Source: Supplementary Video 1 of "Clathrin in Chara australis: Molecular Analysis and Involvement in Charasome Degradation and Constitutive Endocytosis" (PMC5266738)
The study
The authors keep branchlet internodal cells in darkness, with or without inhibitors of endocytosis, and examine charasomes (convoluted plasma membrane domains) and the uptake of styryl dyes by live confocal imaging and electron microscopy.

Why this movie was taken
It shows a living internodal cell after long treatment with a low dose (1 µM) of ikarugamycin, considered a specific inhibitor of clathrin-dependent endocytosis, during dark incubation (the caption says "12" without a unit; the text suggests days). The cell was pulse-labelled with FM1-43, a fluorescent styryl dye that marks plasma membrane and membrane taken up from it. Single panel, greyscale, one confocal optical section. In videos the horizontal sides are parallel to the cell's long axis. For such imaging, chloroplasts were cleared locally with blue light beforehand. Images 2 s apart, 9 frames, played at 7 frames per second. Scale bar 10 µm.

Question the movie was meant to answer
After this treatment, is there dye-labelled material inside the cell, and does it move or stay in place?

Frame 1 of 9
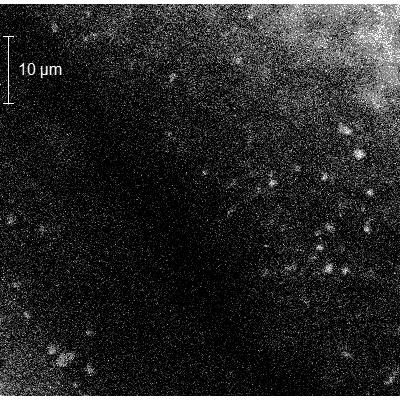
The subject is a giant *Chara* internodal cell. A thin cytoplasm lies between the plasma membrane and a huge central vacuole. Its outer cortex normally anchors files of chloroplasts, here locally cleared, while the endoplasm beneath streams rapidly as myosins pull organelles along actin bundles. The plasma membrane folds into charasomes, which other work links to proton pumping and acidification in light. In darkness they are broken down, and clathrin-coated vesicles are thought to retrieve their membrane. FM1-43 inserts into the plasma membrane and normally reaches the interior only when membrane buds inward, so internal dye reports endocytosis. Ikarugamycin targets the clathrin route, but in *Chara* sub-micromolar doses are reported to affect release of coated vesicles, while at least 100 µM was needed to reduce FM-dye uptake significantly [PMC8211606]. At 1 µM the question is therefore whether labelled compartments still form and whether they move.

In this treated cell, FM1-43 already marks a sparse, uneven population of separate bodies, mostly around 1 µm across, with one patch of 2 to 3 µm that looks like several together. The larger ones are probably endosomes, trans-Golgi-like compartments or clusters of them, since single endocytic vesicles would be far smaller; FM-labelled endoplasmic bodies reach 2.9 µm in untreated *Chara* [PMC4891338]. Some uptake therefore probably persists, through incomplete inhibition or a clathrin-independent route. Charasomes grazed by the optical section could also look like spots, and the diffuse glow may be membrane or wall slightly out of focus. One frame cannot reveal movement; displacement would argue against fixed charasomes.

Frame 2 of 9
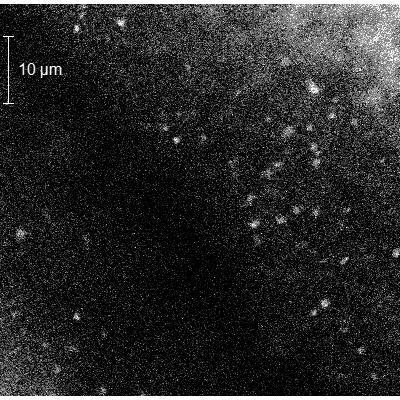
The FM1-43-labelled bodies are mobile. Within 2 s nearly the whole set has been rearranged, and spots have gone from earlier sites while others occupy previously empty ones. The diffuse glow at the edges of the field stays in place, so neither the cell nor the stage simply shifted. This weakens the idea that most spots are charasomes, which are fixed in the plasma membrane, and favours internal organelles carrying endocytosed dye.

In the brighter cytoplasm part of the rearrangement looks like a shared drift. A close pair and several neighbours seem to reappear in the same layout about 12 µm further along, moved obliquely to the cell's long axis and almost parallel to the dark diagonal zone. About half the bodies that could still be in view fit that shift, against about a fifth expected by chance, but one interval alone does not prove it. It would mean roughly 6 µm/s, as expected of endoplasm pulled by myosin along oblique actin bundles, though far slower than the 70 to 100 µm/s reported for *Chara* streaming [PMC8872768, PMC8211606]. Bodies that do not fit may have crossed the focal plane or moved differently. Ikarugamycin has evidently not abolished organelle motility, though how completely it blocks uptake remains open.

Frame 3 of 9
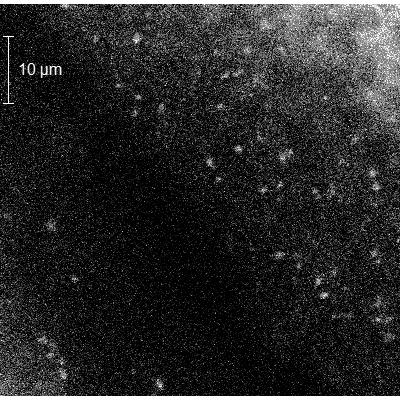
The endoplasm is carrying its labelled organelles in a consistent direction. In another 2 s nearly all the FM1-43 bodies have changed position again, while the diffuse glow in the two corners has held still, and the shift suspected before fits again: about 12 of 29 bodies in the brighter cytoplasm lie near the place it predicts, about twice the chance rate. One body beside the dark zone can now be followed over both intervals, advancing about 12 µm each time. This makes a one-off jolt of the cell unlikely and points to sustained transport at about 6 µm/s, most likely myosin-driven streaming. Roughly as many bodies are visible as before, so those leaving the section are being replaced.

The stream runs at roughly 50° to the cell's long axis, as would fit the helical layout of characean cortex and actin bundles, and nearly parallel to the darker diagonal zone, which still holds few bodies. That zone may therefore be the neutral line between opposite streams, or a place where the section misses the streaming layer. Motion shows transport, not whether this dye entered by clathrin.

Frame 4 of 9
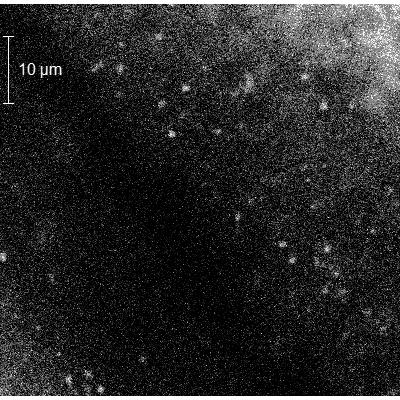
The stream keeps carrying FM1-43-labelled organelles through the section, and its load is patchy. The stretch beside the dark zone that held about ten bodies 2 s ago is now almost cleared, because several of them have moved on about 12 µm downstream, along the zone. The loose group now lying upstream of the cleared stretch partly consists of bodies that were further back, out toward the field edge. The two bodies followed beside the zone have made the same step again. A stream carrying an unevenly spaced load would give such gaps; local fading of the dye would not explain the new positions. The diffuse corner glow has again stayed put.

One body near the border of the dark zone lies within about half a micrometre of an earlier one, which could suggest a cortex-anchored structure or charasome. But a body 12 µm upstream in the previous image was due at just this site, so a newcomer is the better explanation. A broader, dimmer patch about 3 µm long lies where a close pair of bodies was due, and is probably that cluster, seen slightly out of focus.

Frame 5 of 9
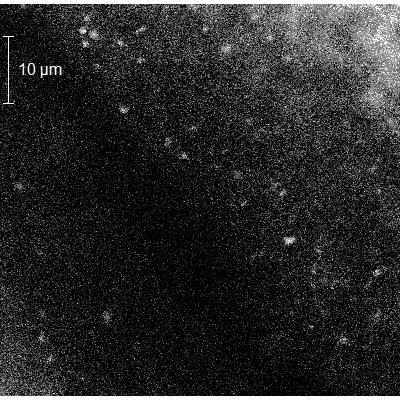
The endoplasm is still moving its FM1-43-labelled cargo downstream, and by this fourth 2 s interval almost no body has kept its place. Much of the loose group has been carried about 11 µm along the dark zone, leaving only faint points behind; one member that was faint now seems to be the brightest body beside the zone, probably because it has come into better focus. A tight set of four bodies within about 4 µm has appeared near the downstream end of the zone; I cannot trace its source, so it may have entered from another focal plane. The broad patch seen before has left its site.

None of the brighter bodies bordering the dark zone remains within half a micrometre of its last position, so they behave as travelling organelles and not as charasomes anchored in the plasma membrane. One or two faint spots do fall close to earlier ones, and at least one of these sites is where an upstream body was due to arrive. A few stationary structures still cannot be excluded. The continued supply of labelled bodies suggests many are circulating on myosin-driven streaming, but says nothing about when or by which route they took up dye.

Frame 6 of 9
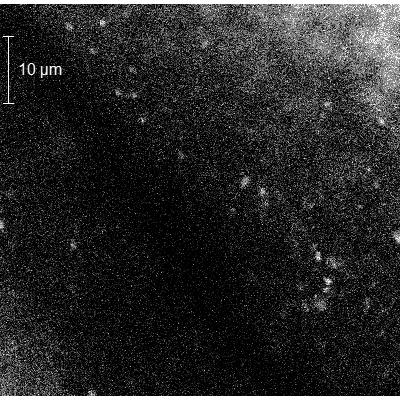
The endoplasm is still delivering FM1-43-labelled organelles, and they arrive unevenly. The brightest body beside the dark zone has moved on about 11 µm along the zone, the same step as before. Behind it, about six bodies now form a loose, irregular chain some 9 µm long, where 2 s ago there were only faint points. The tight group of four at the downstream end is no longer there; a stream moving this way would have carried it out of view.

The chain lies well off the direction of travel, so it is probably not a row of organelles following one actin bundle. Neighbouring parts of the stream, or a loose aggregate, could produce it. One member fits a body that was upstream before, but most have no obvious source and may have come from another focal plane; uptake creating the whole group here within 2 s seems far less likely.

Individual bodies keep changing, yet a sparse band of them persists along the dark zone's border, where the section meets the moving cytoplasm. One fainter spot in that band lies about half a micrometre from a brighter one in the previous image, so an anchored structure or chance replacement remains possible.

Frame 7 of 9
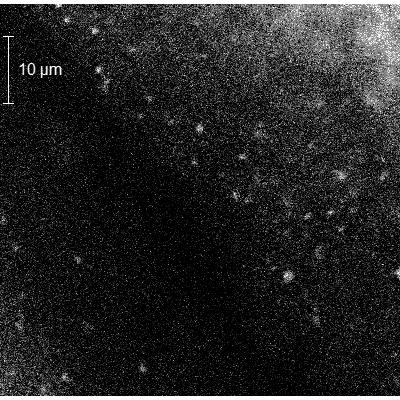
The stream has broken up or carried off the chain of FM1-43-labelled organelles within 2 s, so that chain was a passing arrangement and not a fixed structure. The bright body ahead of it has made a further step of about 10 µm along the dark zone, keeping a compact form, so this organelle has now travelled some 20 µm in 4 s. Near the chain's former site is one round body about 1.5 µm across. It is probably a large endosomal or trans-Golgi-like compartment, or a tight cluster of smaller ones. It is too big to be a single endocytic vesicle, and no labelled body lay upstream where it should have come from, so it more likely entered the focal plane than formed on the spot.

Several bodies also lie across the dark zone, where only one was clear in the previous image, so labelled cargo is again visible on both sides. The whole field, corner glow included, has become slightly dimmer; a small change of focus is possible and could alter which bodies show. A few spots lie within about 1 µm of earlier ones and could be slow or anchored structures, or chance replacements. Most of the population still behaves as mobile organelles.

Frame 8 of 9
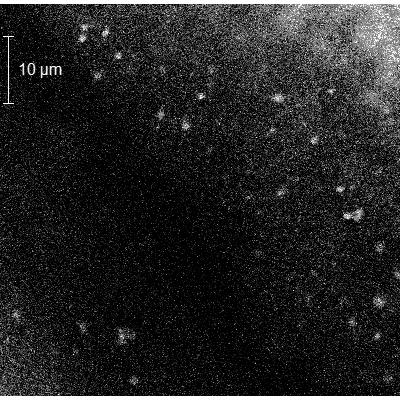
The endoplasm has again exchanged most of its FM1-43-labelled organelles within 2 s. The large round body is gone from its site, and the middle of the dark zone's border has nearly emptied. The body followed along that border is no longer bright; a faint spot lies about where it was due, so it may be leaving the focal plane. A group of five has gathered near the zone's downstream end, and some of them lie where bodies from the border were expected. The corner glow has held its place, so the organelles are moving within the cell.

In the brighter cytoplasm two bodies now touch or overlap, spanning about 3 µm along the cell's long axis. Across the dark zone lies an irregular patch about 2.5 µm wide. Both are probably clustered endosomal or trans-Golgi-like organelles, and a single image cannot show fusion.

One spot cut by the field edge lies about where one was before, though dimmer. Only part of it is visible, so it is a weak candidate for an anchored structure such as a charasome, and replacement by a newcomer remains possible.

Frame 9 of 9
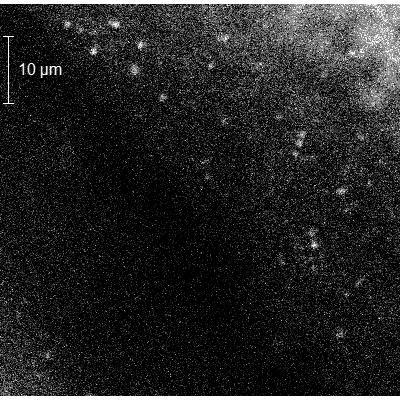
The stream is still carrying FM1-43-labelled organelles at the end of the series. The touching pair has left its site, and a short row of three has appeared about 12 to 13 µm downstream, where the pair was due. The row is probably the same cluster, carried along and loosened enough to show its members, so organelles can travel as a group without being tightly joined. The irregular patch across the dark zone has also gone. Six or so bodies lie near the zone's downstream end in a new arrangement, and only one faint spot is clear on its far side.

The candidate anchored spot at the field edge has disappeared, which weakens that reading. Another body lies within about 0.4 µm of an earlier one, but an upstream body was due close to there, so a newcomer is likely.

Across eight intervals, this treated cell contains labelled bodies that mostly move, many of them along the dark zone at about 6 µm/s, probably by myosin-driven streaming. Some dye uptake therefore probably persists, but the movie cannot show whether it reflects incomplete clathrin inhibition or another route, or how it compares with an untreated cell.

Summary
A *Chara* internodal cell stirs a thin cytoplasm around its vacuole. In other work on characean cells, myosins on actin bundles drive this stream. FM1-43 inserts into the plasma membrane and should mark internal organelles only after membrane is taken up. At 0 s the ikarugamycin-treated cell already contained scattered labelled bodies, mostly around 1 µm across, with clusters of 2 to 3 µm. Most are probably endosomes, trans-Golgi-like compartments or groups of them.

By 2 s nearly all had changed position, and this turnover continued in every interval to 16 s while the diffuse corner glow held its place. In the larger, brighter stretch of cytoplasm the movement was directed. Many bodies shared a shift of about 11 to 13 µm per 2 s, or roughly 6 µm/s, at about 50° to the long axis and nearly parallel to the dark zone. Some were followed for several images, including a bright body beside the zone from 6 to 12 s, and a touching pair at 14 s that probably became the row of three at 16 s. The load was patchy, and other bodies could not be traced, probably because they crossed the focal plane. Visible bodies fell somewhat, from about 35 to 40 per image early to 25 to 30 later, but bright ones kept coming. No uptake event was seen.

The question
The movie answers this partly. It shows movement clearly: in each pair of images almost every labelled body leaves its site while the background stays put, and about 38% of bodies that could still be in view fit one shared shift, against about 21% by chance. Directed travel fits internal organelles in the streaming endoplasm far better than charasomes fixed in the plasma membrane, so dye-labelled material is very probably inside the cell.

Few bodies lay close to earlier sites, not clearly more than expected by chance, and several of these are explained by newcomers. Rare anchored structures remain possible. Continued labelling at 1 µM fits a report that at least 100 µM ikarugamycin is needed to reduce FM-dye uptake significantly in *Chara* [PMC8211606]. The movie cannot show the uptake route, or whether uptake was reduced, because it has no untreated cell.

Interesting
1. A dark diagonal zone stayed in place, held few bodies and ran nearly parallel to the stream. It may be the neutral line that separates opposite streams in characean cells. Bodies nearer to it tended to make shorter steps (about 11 µm) than those furthest away (about 13 µm), and a few matches on its far side suggest movement the opposite way, but these are too few to prove it. The section could instead dip into the vacuole there. Faster imaging on both sides and a z-stack would tell.

2. The stream seems slow. About 6 µm/s is far below the 70 to 100 µm/s reported for *Chara* [PMC8872768, PMC8211606], and below the roughly 17 µm/s measured in the paper's other movie, of a cell given 150 µM ikarugamycin for 30 min. Nearness to a neutral line, the long dark treatment, the drug or the light-cleared window could each slow it; the cause is unknown, and faster bodies would have left the field unmatched. Streaming speed in untreated dark cells, measured away from the neutral line, would test this.

3. Labelled bodies differ in size, and some clusters reach 2 to 3 µm. Ikarugamycin might enlarge or aggregate endosomes, but FM-labelled bodies up to 2.9 µm occur in untreated *Chara* [PMC4891338], so nothing here demands a drug effect. Bodies were not grouped more than expected by chance overall, although the pair at 14 s apparently travelled together. Size distributions in untreated cells, trans-Golgi markers and electron microscopy would separate these.

